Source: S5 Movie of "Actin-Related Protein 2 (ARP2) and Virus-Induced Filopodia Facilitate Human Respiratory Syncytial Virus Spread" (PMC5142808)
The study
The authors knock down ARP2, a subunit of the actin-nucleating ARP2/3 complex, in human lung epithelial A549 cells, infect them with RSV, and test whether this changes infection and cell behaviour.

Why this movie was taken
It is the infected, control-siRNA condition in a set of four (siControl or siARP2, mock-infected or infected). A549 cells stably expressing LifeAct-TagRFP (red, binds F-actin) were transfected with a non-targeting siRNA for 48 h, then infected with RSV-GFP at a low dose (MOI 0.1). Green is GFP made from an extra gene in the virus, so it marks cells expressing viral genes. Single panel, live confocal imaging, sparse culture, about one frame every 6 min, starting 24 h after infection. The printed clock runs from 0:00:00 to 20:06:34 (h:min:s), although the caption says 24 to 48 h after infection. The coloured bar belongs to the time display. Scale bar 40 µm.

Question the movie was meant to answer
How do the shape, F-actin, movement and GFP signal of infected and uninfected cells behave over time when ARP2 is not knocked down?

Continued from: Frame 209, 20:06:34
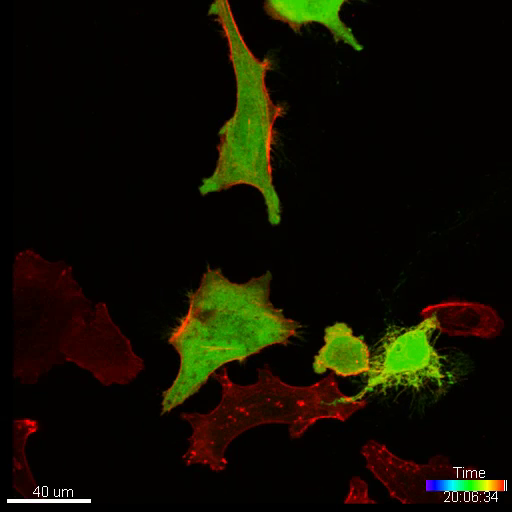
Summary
RSV expresses its genes in the cytoplasm of A549 cells, while actin polymerisation pushes out protrusions and actomyosin pulls rears in. At 0:00, one cell expressed GFP strongly, two central cells weakly, and the upper cell at a trace about twice its GFP-negative neighbours. The upper cell then brightened steadily, until almost as bright as the strongest cells. The central cells brightened modestly. The cell below, dark for the first 9 h, became faintly positive between about 9 and 12 h and kept rising to 20:06.

Infected cells repeatedly extended lobes and long processes, switched fronts and recoiled their tails. The upper cell's rear recoiled more than 40 µm by 5:40, and the strongly positive cell's about 50 µm by 7:31. That cell rounded from 11:29, swelled and blebbed at 12:33, was a pale ghost at 12:39 and had lost its GFP by 12:45, so it died by lysis. The right central cell then migrated through its space. The incoming infected cell collapsed into blebs at 16:14, lost them by 16:31 and partly respread with a branched fringe. A later immigrant had migrated in from the right by 19:32. GFP-negative cells remodelled too, but several residents stayed near their starting sites.

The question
Partly answered. With ARP2 not knocked down, GFP-positive cells make broad sheets, spikes and long processes, keep cortical actin and often relocate. The body of the strongly positive cell travels about 0.8 cell diameters per hour, the incoming and right central cells about 0.2, and the left central cell about 0.1. The GFP-negative left pair and the cell below manage about 0.06-0.07, though a small GFP-negative cell reaches about 0.24, so GFP level and speed do not match one to one. In the mock-infected control-siRNA movie three cells travel about 0.04-0.06 with few long processes, and one infected cell in the ARP2-knockdown movie about 0.03, staying rounded and in place. This fits infection raising movement when ARP2 is present, but rests on a handful of cells and unmatched fields. GFP appears in one new resident and rises in the upper cell. The upper cell's signal preceded clear contact; the cell below lay close to infected neighbours for hours, so spread and delayed earlier infection both remain possible.

Stress fibres look sparser late in the infected central cells, but LifeAct dims to about a third in the mock control as well, so this cannot be assigned to infection.

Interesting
1. Two infected cells rounded with opposite outcomes. One swelled, blebbed and lost its GFP within about 12 min (12:33-12:45); the other contracted into a blebbing ball, kept its GFP and partly respread (16:14-20:06). The lysis is clear; its pathway is not, and light stress could contribute to either. RSV can trigger late necroptosis in airway epithelium [PMC12698537]. Membrane-integrity dye, caspase and MLKL reporters, ROCK inhibition and lower illumination would separate these.

2. The cell below gained GFP evenly through its body, to nearly three times its early level, while other GFP-negative cells stayed flat. This is probably new viral expression in a resident. It began before the recovering cell's thread reached it, so another contact, released virus or a slow first infection is the likely source. Blocking new entry after 24 h, or mixing differently labelled viruses, would distinguish them.

3. New protrusion tips are often GFP-rich but LifeAct-poor. Cytoplasm may enter them ahead of dense actin, perhaps by pressure-driven protrusion. The pattern is clear but the mechanism is uncertain, since LifeAct can miss sparse or fast-turning actin and RSV-GFP is bright. Imaging with another actin probe and a membrane marker, plus acute ARP2/3 or myosin inhibition, would separate these.

